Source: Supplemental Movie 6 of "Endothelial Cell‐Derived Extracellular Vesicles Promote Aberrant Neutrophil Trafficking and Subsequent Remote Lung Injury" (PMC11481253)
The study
The authors use sepsis patients' blood, a mouse sepsis model, cultured endothelial cells and intravital microscopy to study how neutrophils move across vessel walls, and whether EVs released by endothelial cells play a part.

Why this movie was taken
It is the control-EV condition, paired with a movie using EVs from LPS-stimulated cells. A normal, anaesthetised C57BL/6J mouse received an intravenous injection of EVs from vehicle-treated mouse lung endothelial cells (Con-EVs). Confocal intravital imaging of the lung microcirculation, one panel. Green: FITC-dextran in blood vessels. Red: PE anti-Ly6G antibody, labelling neutrophils. Blue: DiD-labelled EVs. Ten frames; the printed clock runs from 00:04:59 to 00:09:04, about 27 s apart on average (methods state 30 s intervals). Scale bar 25 µm. The file number does not follow the movie number; the colours fit either EV movie, so the control identity rests on the caption.

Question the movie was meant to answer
Where are the injected EVs in the lung microcirculation relative to neutrophils, and how many neutrophils are there and how do they behave?

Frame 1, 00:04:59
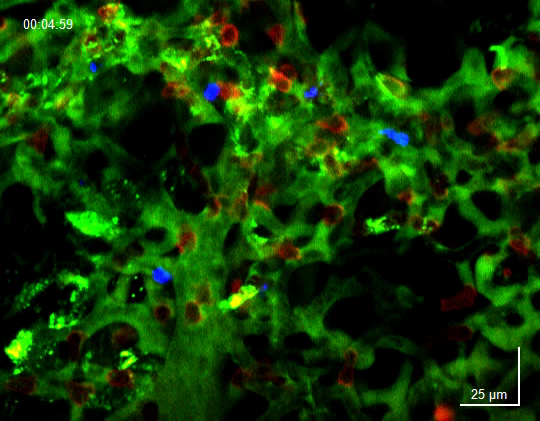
The lung's alveolar capillaries form a dense mesh around air-filled alveoli, and here FITC-dextran marks the plasma in that mesh and in a wider vessel joining it, while the airspaces stay dark. Mouse lung capillaries are often under 5 µm wide, so neutrophils must deform to pass and many linger there even in healthy animals (PMC12126238), forming a marginated pool. The experiment asks whether EVs from unstimulated endothelium, which should carry little inflammatory signal, settle near these cells or alter their number and movement.

Several dozen Ly6G-positive neutrophils already occupy the capillary bed, many with a labelled rim as expected for a surface antibody. Some are round and others elongated, consistent with squeezing through segments, but this frame alone cannot separate lodged from passing cells. Without a pre-injection view, their number cannot be attributed to the EVs.

DiD marks only a handful of sites, mostly within or beside perfused capillaries. The larger ones span roughly 7–12 µm, far too big for single EVs, so they are probably aggregates or EVs bound to or taken up by cells. One abuts a neutrophil; most others lie apart. The very bright granular patches may be phagocytes that have ingested tracer, though local trapping or leakage is possible. One, beside the wide vessel, is also strong in the PE channel, so autofluorescence or spill-over is possible too; a tiny DiD deposit sits at its edge.

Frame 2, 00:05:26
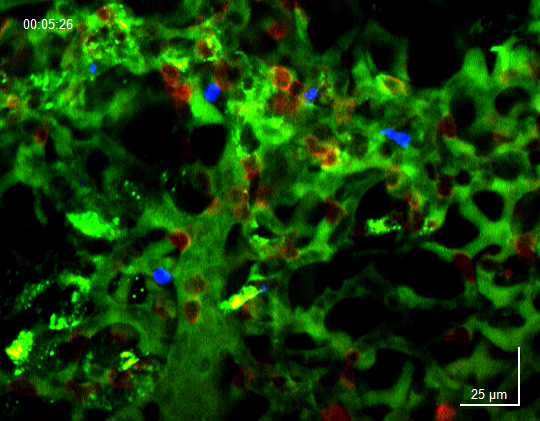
The neutrophil pool is turning over while the EV-positive sites stay put, so the two are mostly uncoupled here. In 27 s, the neutrophil that abutted a DiD site has gone from that spot. Others now sit on the site's far side, a few micrometres away, but the DiD signal itself has not moved, so that contact was brief or coincidental. Carriage by a circulating neutrophil is therefore unlikely for these EVs; they are probably lodged in capillaries or held by sessile cells.

Over the wide vessel, two neutrophils behave differently: the trailing one keeps its place, while the leading one has probably moved about 6 µm toward a side branch where another DiD site lies. A shift that short in 27 s suggests crawling on the wall rather than carriage by flow. Elsewhere cells have vanished or appeared in capillary segments, the stop-and-go transit expected of a marginated pool. The interval is too long to match many identities, and a slight focal shift, seen in altered airspace outlines, could account for some changes. Overall neutrophil density is similar or slightly lower.

The granular patches also stay fixed, which fits sessile phagocytes or trapped tracer.

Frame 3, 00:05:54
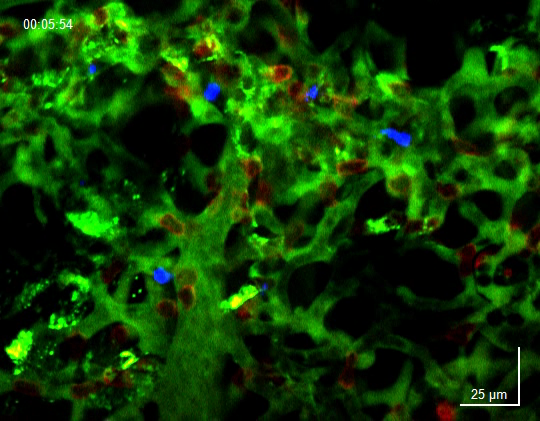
Neutrophils are still moving through the bed in two modes, slow creeping and faster transit, and neither carries the EVs. The pair over the wide vessel have probably each shifted about 5-6 µm in the same direction, the trailing one now following the leader, while DiD sites stayed within about a micron. If they are the same cells, that is roughly 12 µm/min, near the 9.6 µm/min reported for neutrophils crawling in control mouse lungs (PMC11615809) and far slower than free flow.

In the capillaries, a rod-shaped neutrophil, about 15 µm long, now occupies a segment below the elongated DiD site, as expected for a cell deformed to fit a narrow lumen. Others have left or been replaced, with no clear rise in number.

The leading creeper now lies about 2 µm from the DiD site at the branch. Another neutrophil remains beside the small upper site, which shows a small extra lobe on that side, lying over Ly6G signal. Neither site is carried along, and overlap at this resolution, especially with some focal change, is not evidence of uptake.

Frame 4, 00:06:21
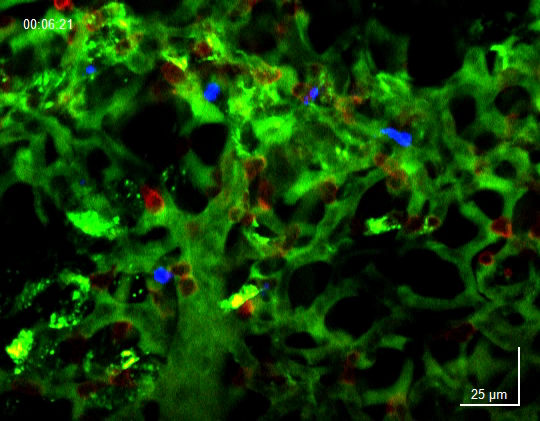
A creeping neutrophil reaches an EV deposit: the leader of the pair over the wide vessel moves another 4 µm and now touches the DiD site at the branch, with slight overlap of Ly6G and DiD signal. The trailing cell follows by 4-5 µm. That is about 10 µm/min, close to the previous interval, and a further similar step makes slow crawling more likely than a random swap of cells. The branch deposit does not move, so the cell came to it, but whether the EVs attract or hold it cannot be told from one contact.

Other neutrophils clear their segments within 27 s. The rod-shaped one below the elongated DiD site has left, so its lodging was temporary. Elsewhere a wedge-shaped neutrophil fills a capillary junction, a bright one has appeared at an alveolar border, and cells beside a granular patch stay put, so dwell times vary.

The small upper DiD site now looks two-lobed, with a Ly6G-positive cell still alongside; this may be a cluster or a tilted cell seen at a different depth. The other main sites hold position without visible transfer. Neutrophil number has not risen, and most airspaces still exclude dextran, giving no sign of new plasma leakage.

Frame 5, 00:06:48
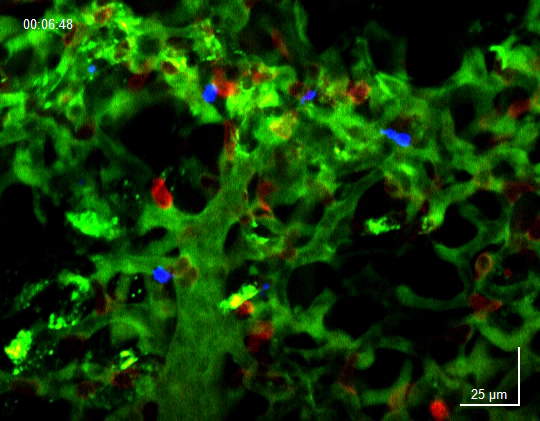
The neutrophils keep exchanging through the bed, and one new arrival now touches a large DiD site near the upper capillaries. That site was clear of Ly6G-bright cells on this side 27 s ago and has shifted only about a micron, so the neutrophil probably came to the EV signal, although focal change could have revealed it. Their slight overlap is at the optical limit and does not show uptake.

A rod-shaped neutrophil, roughly 17 µm long, has appeared in a narrow segment beside an airspace, probably moulded by the capillary wall. The bright neutrophil bordering an alveolus below has probably moved 4-5 µm and lengthened, consistent with crawling.

At the branch, the pair has drawn together against the DiD site: the leading cell advanced only 1-2 µm and the trailing one about 4 µm. The leader has thus slowed while touching the deposit, which could reflect adhesion there, or simply the narrow entrance to the branch. Several neutrophils have left and others appeared, but without a clear net rise in number.

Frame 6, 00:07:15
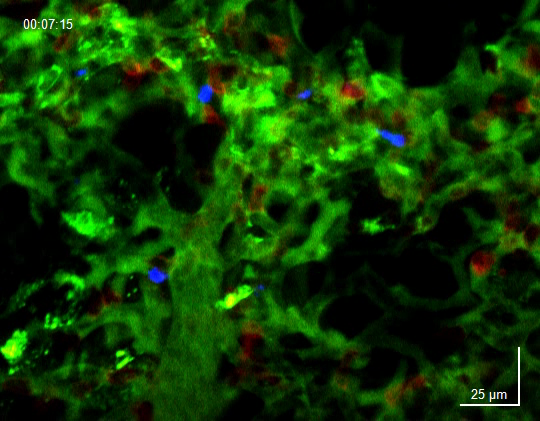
The crawling and lodged neutrophils let go or move out of view while most EV deposits stay, so even the slower cells are only temporary residents. The pair over the wide vessel is gone after several intervals of apparent creeping. A dim Ly6G-positive cell still touches the DiD site at the branch, now on its other side, possibly one of the pair after a 7-10 µm move into the branch, though detachment into flow and a new arrival are equally plausible. The bright neutrophil bordering the alveolus has also left, and the rod-shaped cell has cleared its segment. A wedge-shaped neutrophil now lies just below the large upper DiD site; it may be that rod-shaped cell, remoulded.

The large DiD sites shift only with the surrounding tissue, about 2 µm. The small round deposit in the upper capillaries behaves differently: it lengthens and moves nearly 3 µm past tissue landmarks that stay put, as if carried by a crawling cell. It has no Ly6G signal, so a neutrophil is an unlikely carrier. The large upper site still has a neutrophil alongside, but no DiD has visibly passed into these cells.

This frame is slightly less sharp, so a focal change may explain some losses. Neutrophil number has not risen.

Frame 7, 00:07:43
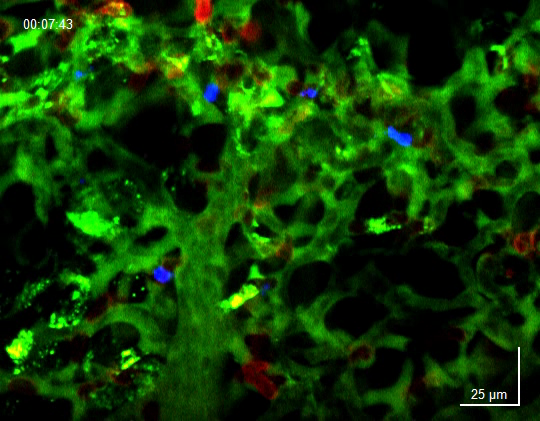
Neutrophils again leave the EV deposits behind, and fewer are now visible in this plane. The two cells flanking the large upper DiD site are gone within 28 s, while that site moves only with its surroundings and takes no visible part in their departure. Not every neighbour leaves: dim Ly6G-positive cells remain beside the branch site and the small upper site, so dwell times vary.

The small round deposit in the upper capillaries has moved another 3 µm or so past fixed landmarks, leaving only a faint DiD speck near its old place. Its rate, about 7 µm/min, is near the 10 µm/min reported for patrolling monocytes in lung (PMC5742122), so a Ly6G-negative crawling cell is a plausible carrier, though nothing here labels one.

The small upper site again looks two-lobed. It may be a cluster of separate EV deposits or vesicles inside a cell, seen at a slightly different depth; splitting is not established.

Below, beside the wide vessel, an elongated neutrophil about 22 µm long has appeared, probably moulded by a capillary, and a very bright one has entered at the edge of the upper capillaries. The bright rounded cell in the upper capillaries is gone. Many airspace outlines have also changed, so focal drift may explain part of the exchange and of the lower count.

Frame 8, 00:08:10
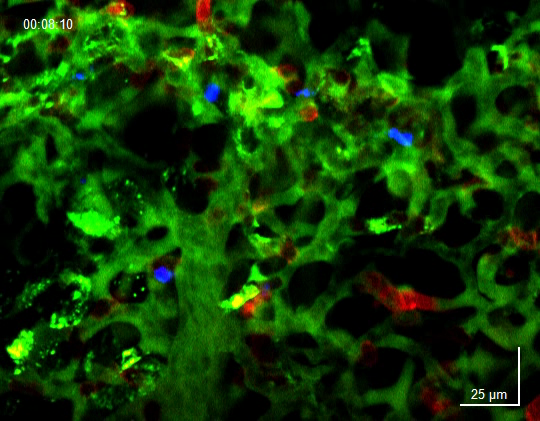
Neutrophils enter capillary segments that were open to plasma 27 s ago, showing how quickly single segments refill while most EV deposits stay in place. The clearest arrival is a Ly6G-positive stretch about 35 µm long, moulded along the wall between two alveoli. That is too long for a typical single neutrophil, so it is probably two or more cells in single file, held up where the lumen narrows, although one cell moving during the scan could also look stretched. The elongated cell beside the wide vessel has left.

A bright neutrophil has come within a few micrometres of the small upper DiD site, and another has settled against the granular patch beside the wide vessel, where its Ly6G signal overlaps the tiny DiD deposit at the patch's edge. That overlap makes contact likely but does not show uptake. A dim cell also remains against the branch site, a longer stay than most.

The small upper site is a thin streak again and has shifted about 2.5 µm beyond the tissue, toward its older Ly6G-positive neighbour, which may be a real displacement or a tilted object at a new depth. The drifting round deposit has nearly stopped. Departures elsewhere outnumber these arrivals, so neutrophil number has not risen.

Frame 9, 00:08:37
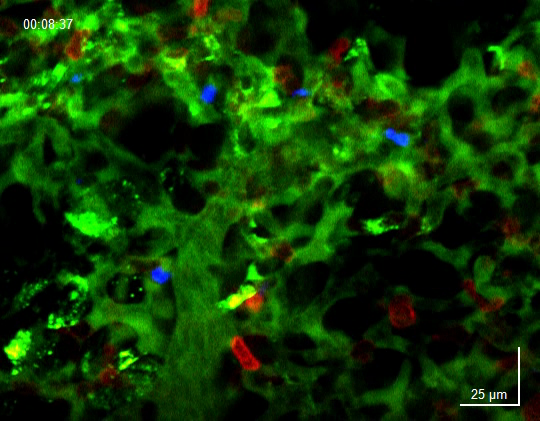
The capillary bed clears its longest hold-up within 27 s, so that blockage was transient. The 35 µm Ly6G-positive stretch between two alveoli has gone, and a single rounded neutrophil, about 12 µm across with a labelled rim, lies near its former brightest part. It may be one cell of a file that broke up, having rounded once no longer squeezed; a bent neutrophil further along could be another, but a new arrival or a stretched scan of one cell remains possible.

Beside the wide vessel, a rod-shaped neutrophil about 18 µm long again appears, showing that narrow segments there are reused. The neutrophil against the granular patch stays and has rounded up, while the tiny DiD deposit beneath its edge fades to a streak, which could be masking, focal change or displacement by the cell. The Ly6G-positive cell beside the small upper site also stays, whose other neighbour has left or dimmed. The dim cell at the branch site is now much less apparent, through departure or focal change.

The larger DiD sites shift only 1-2 µm with the tissue, still without visible transfer. Neutrophil number shows no sustained rise.

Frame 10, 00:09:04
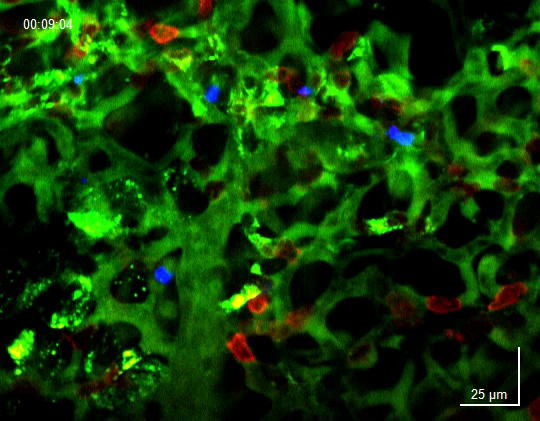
Neutrophils keep moving and reshaping as the movie ends, while the larger EV deposits remain where they lodged. The rod-shaped cell beside the wide vessel has probably stayed, shortening from about 18 to 14 µm and broadening, as expected if it has crept into a wider part of its capillary. Near the rounded neutrophil's former position, only a dim Ly6G-positive cell remains, and two elongated cells, about 16-19 µm long, now lie further along; the rounded cell may have squeezed into a segment, but new arrivals fit equally well. Another bright neutrophil has appeared in the upper capillaries, away from the larger DiD sites.

The neutrophil against the granular patch stays, and the tiny DiD deposit at its edge is now barely distinct. A Ly6G-positive cell also remains beside the small upper site, as in nearly every frame. The larger DiD sites shift only 1-2 µm with the tissue, without visible transfer.

Over four minutes, EV–neutrophil contacts range from under 30 s to several minutes. Visible neutrophils fell from roughly 55-60 at the start to about 30 at 00:08:10, then recovered slightly. Because focus also changed, and without a pre-injection view, neither the fall nor the lack of accumulation can be attributed to the Con-EVs.

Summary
Lung capillaries hold a marginated pool of neutrophils that squeeze, pause and move on while plasma perfuses the bed around open alveoli. Roughly 55–60 Ly6G-positive cells were visible at 00:04:59, about 30 at 00:08:10 and 35–40 at 00:09:04; focal change may explain part of that fall. A pair over the wide vessel probably crawled at 10–12 µm/min up to 00:06:21, the leader moving first, close to the 9.6 µm/min reported for control mouse lung (PMC11615809). The leader touched a DiD site at the branch at 00:06:21 and slowed; the pair was gone from the vessel by 00:07:15. Elsewhere, neutrophils commonly appeared in or left capillary segments within one interval. A 35 µm Ly6G-positive stretch, probably several cells in file, filled the wall between two alveoli at 00:08:10 and had cleared by 00:08:37.

The three largest DiD sites moved only with the tissue, to within about a micron. A small round deposit migrated about 8 µm, mostly between 00:06:48 and 00:07:43, and the small upper site shifted about 4 µm. No frame establishes DiD passing into a neutrophil, though Ly6G and DiD signals overlap slightly at several contacts.

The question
Partly answered. The Con-EVs occupy a handful of discrete sites within or beside perfused capillaries, and most neutrophils lie away from them. Some contacts are brief: a neutrophil abuts the large upper site at 00:04:59 and has left by 00:05:26, and other cells flank it at 00:07:15 and are gone at 00:07:43. Others last: one or more Ly6G-positive cells touch the branch site from 00:06:21 to 00:08:10, and one lies beside the small upper site from 00:05:26 to the end, though identities cannot be proved. Neutrophils crawl, lodge or pass through, and do not accumulate. In the paired LPS-EV movie, Ly6G signal covers about 12–20% of the field against 4–7% here, but that is another mouse and field, with possibly different display settings. One optical plane and no pre-injection view mean an effect of Con-EVs cannot be judged.

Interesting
1. One small DiD deposit migrates. It stayed put until 00:06:48, then moved about 6 µm in 55 s past fixed tissue landmarks, lengthening as it went and leaving a faint speck behind. It lacks Ly6G, so a crawling cell such as a patrolling monocyte, reported at about 10 µm/min in lung (PMC5742122), may carry it. Confidence is moderate; a monocyte is a guess. Z-stacks with CX3CR1 or CD11c reporters would test it.

2. Neutrophils may queue in single file. The 35 µm stretch at 00:08:10 suggests that one slow cell briefly holds up others. Confidence is moderate, because one cell moving during the scan could look stretched. Imaging at several frames per second with a nuclear label would count the cells.

3. Neutrophils recur beside one granular patch that also bears a tiny DiD deposit. They lie there from 00:04:59 to 00:06:48, are faint or absent at 00:07:15 and 00:07:43, and return from 00:08:10 to 00:09:04, when Ly6G overlaps the fading deposit. A sessile phagocyte may retain them, or the capillary may simply be narrow there; the patch's signal in two channels leaves its identity open. Confidence is low. A macrophage marker, dwell-time comparison with matched segments, and macrophage depletion would separate these.

